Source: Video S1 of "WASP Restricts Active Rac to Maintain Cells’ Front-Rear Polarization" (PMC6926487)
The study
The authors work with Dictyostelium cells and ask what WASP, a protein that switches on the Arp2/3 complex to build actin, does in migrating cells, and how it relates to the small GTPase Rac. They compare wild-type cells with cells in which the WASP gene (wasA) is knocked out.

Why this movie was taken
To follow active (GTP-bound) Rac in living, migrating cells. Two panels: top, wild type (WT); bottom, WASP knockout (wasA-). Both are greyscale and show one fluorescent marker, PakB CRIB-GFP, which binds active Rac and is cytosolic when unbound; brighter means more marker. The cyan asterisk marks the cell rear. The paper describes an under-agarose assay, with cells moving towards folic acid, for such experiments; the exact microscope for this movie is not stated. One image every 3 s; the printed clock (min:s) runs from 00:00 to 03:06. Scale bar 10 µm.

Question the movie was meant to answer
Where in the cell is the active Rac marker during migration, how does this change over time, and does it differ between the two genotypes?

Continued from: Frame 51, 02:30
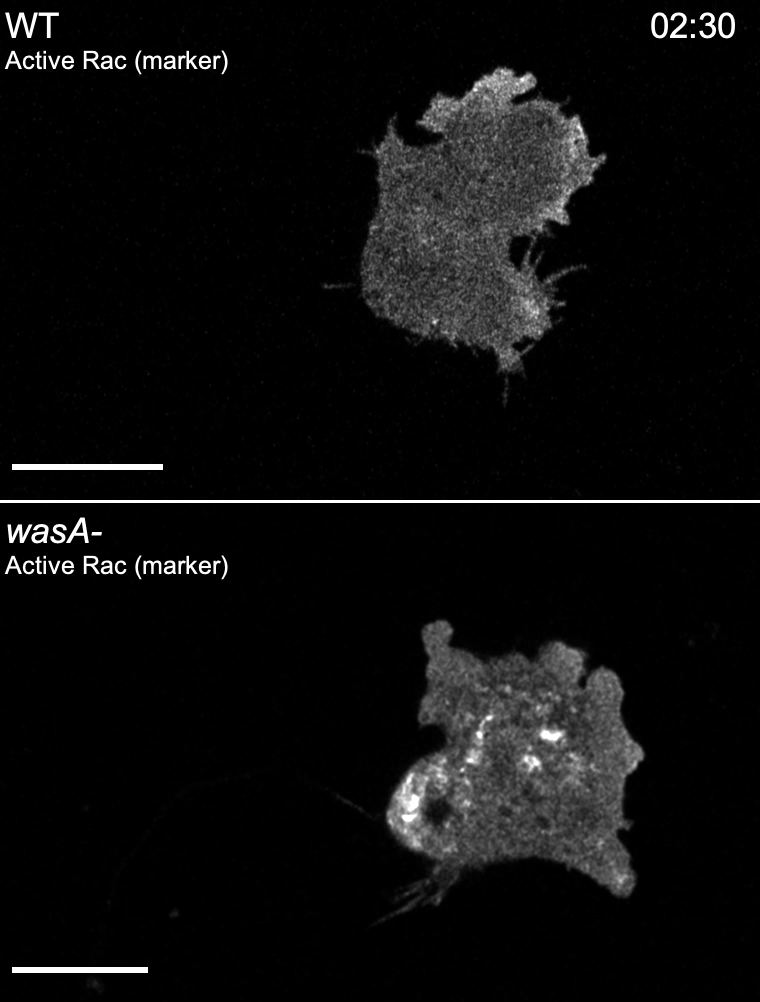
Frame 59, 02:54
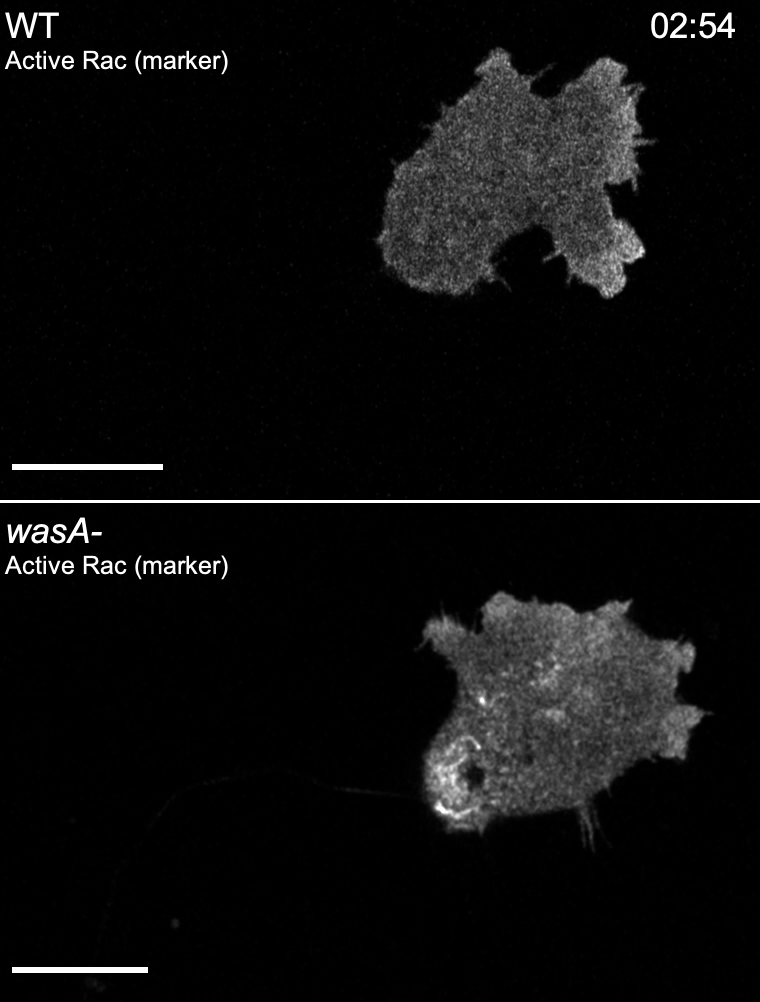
The wasA- cell is clearing active-Rac marker from its mid-body while its rear keeps it, which supports a defect worst at the retracting end. As the two mid-body clusters move forward, one fades gradually from about 02:39 and is weak by 02:51; the other holds until 02:51 and drops by 02:54. The whole cell looks brighter in the single frame at 02:45, so that moment is not a burst of Rac activity. The chain of puncta also thins to about one spot. These clusters are therefore slow to clear, not permanent. The rear's dense crescent instead breaks into fine mesh, then resolves into thin arcs along its edge and beside the open vacuole, as it advances roughly 3 µm. Thin arcs suggest tubulated or folded membrane; the marker cannot distinguish them. Its front still extends about 5 µm, filling a cleft by 02:45 before splitting into knobs, while its lower arm collapses to retraction fibres.

The wild-type cell withdraws its lower lobe by 02:42 and grows a pseudopod about 5 µm from the neighbouring front corner, with marker concentrated at its tip. Its rear stays smooth and free of persistent clumps.

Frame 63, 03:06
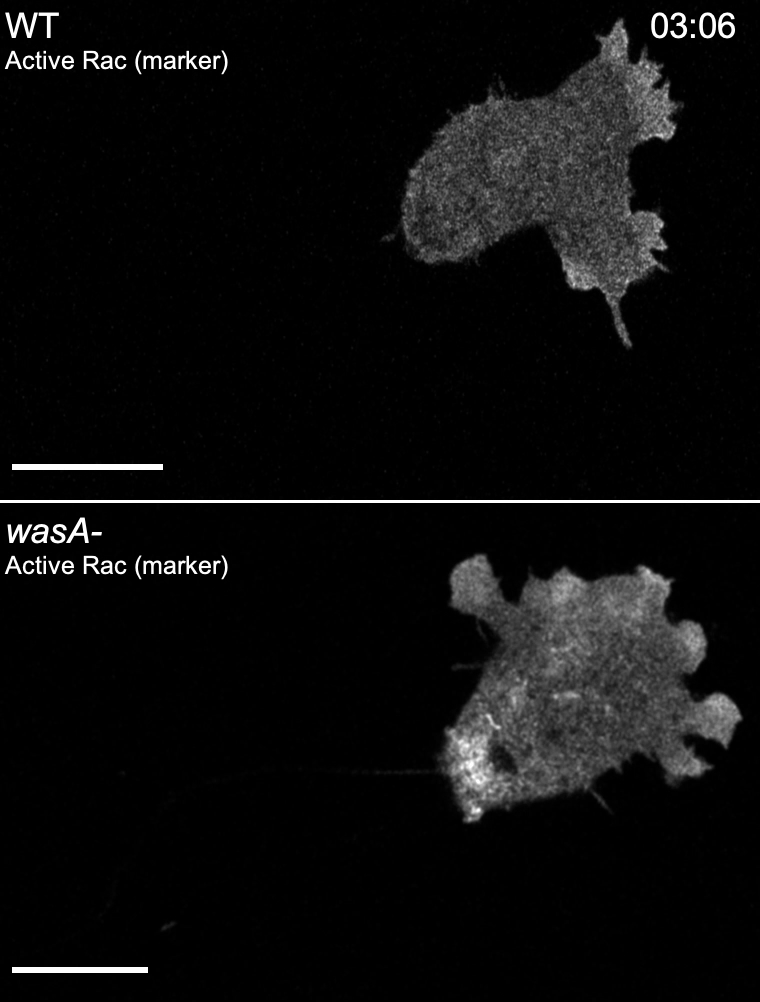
The wasA- cell ends the movie still holding active-Rac marker in its rear while marker comes and goes elsewhere. The rear's lower arc dissolves into dense mesh by about 03:03, but a short rod beside the vacuole stays bright and travels forward as the rear advances roughly 1.5 µm. Mid-body, one spot spreads into a loose cluster and fades within about 6 s, so slow clearance there is patchy. The front remains divided: one leading knob swells on a narrow neck while its lower neighbour shrinks, and a side lobe grows about 3 µm as the adjacent knob collapses to fibres. Uniform marker in these lobes may partly reflect cytosol.

The wild-type cell withdraws its flank protrusion and concentrates marker at two ragged, opposing corners. A lower point extends about 3 µm, then thins. Its rear advances about 1.5–2 µm without clumps.

Over the whole movie, freshly extended areas carry about 1.8 times the body's marker in the wild-type cell and about 1.35 times in the wasA- cell. In these two cells, WASP loss leaves front Rac activation possible but weaker by this marker, and probably impairs confining or clearing Rac activity at the rear.

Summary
Migrating Dictyostelium cells switch Rac on locally at the membrane, where it is known to engage SCAR/WAVE and Arp2/3 to push out pseudopods, while the rear contracts. The wild-type cell does this throughout: some marker-rich rims flare and fade within seconds (00:00–00:24), one lower front region stays enriched for about a minute, several pseudopods compete (00:54), and two opposing corners are enriched at the end (03:06). Its rear advances with a faint rim and no lasting clumps.

The wasA- cell also migrates, and here it moves faster than the wild-type one (about 9 versus 6 µm/min net), although wasA- cells are on average about 30% slower and retract their tails poorly (PMC5800805). It resolves several arms into one axis by 00:42, splits its front, consolidates it around 01:33 and 02:18, then splits it again. Its lobes fill with moderate marker, but its brightest signal sits at the rear as puncta, then rods and loops (00:42), mesh (00:54), clumps (01:33), and arcs and mesh (02:54–03:06). These structures travel with the retracting rear and are remodelled without disappearing, always covering roughly 9–14 µm². Mid-body clusters dim and re-brighten, some lasting tens of seconds.

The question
The movie largely answers it for these two cells. In wild type, the marker is enriched mainly at protrusions (00:00, 00:54, 02:09, 03:06); arms and buds on the flank toward the rear, marked from about 01:12 to 01:39, are an exception. In the wasA- cell, fronts still gain marker (00:54), but freshly extended areas reach about 1.35 times the body level against about 1.8 in wild type, and the strongest signal stays at the rear (00:54, 01:33, 02:09, 03:06). WASP therefore seems unnecessary for switching Rac on at the front, but probably helps confine or clear active Rac at the rear. The study's companion movie of rescued cells agrees: with normal WASP the marker stays at the front, while WASP with a defective Rac-binding site leaves marked structures in the rear alongside strongly marked fronts. The weak front here may thus belong to this cell rather than to WASP loss. Stalled clathrin pits, which linger about fivefold longer without WASP (PMC5800805), are a plausible site for the rear signal, but folded membrane or marker trapped in vesicles could contribute. The movie does not show the mechanism.

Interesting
1. In the wasA- cell, mid-body clusters dim and return in place (00:30–00:42; 01:15–01:27), and two brighten around the site of a vacuole that vanished at 02:03. Contractile-vacuole membrane may gain active Rac as the vacuole empties, or one lasting structure may flicker in and out of focus. Confidence is low to moderate; co-image a vacuole marker such as dajumin, and compare a CRIB mutant that cannot bind Rac.

2. A marker-rich ring about 1.3 µm across forms at a wasA- lobe at 01:15 and fades within about 6 s. If it is a closing macropinosome, Rac can be switched off there without WASP, making the rear defect local. Confidence is moderate on the fading, low on identity; add fluorescent dextran and a PIP3 reporter.

3. The wild-type cell pushes a dim flap past a bright line (01:33), which fills with marker by 01:48. Rac may be activated after a bleb forms, or a thin lamella may be thickening. Confidence is low; image membrane, F-actin and marker together, and inhibit myosin II.

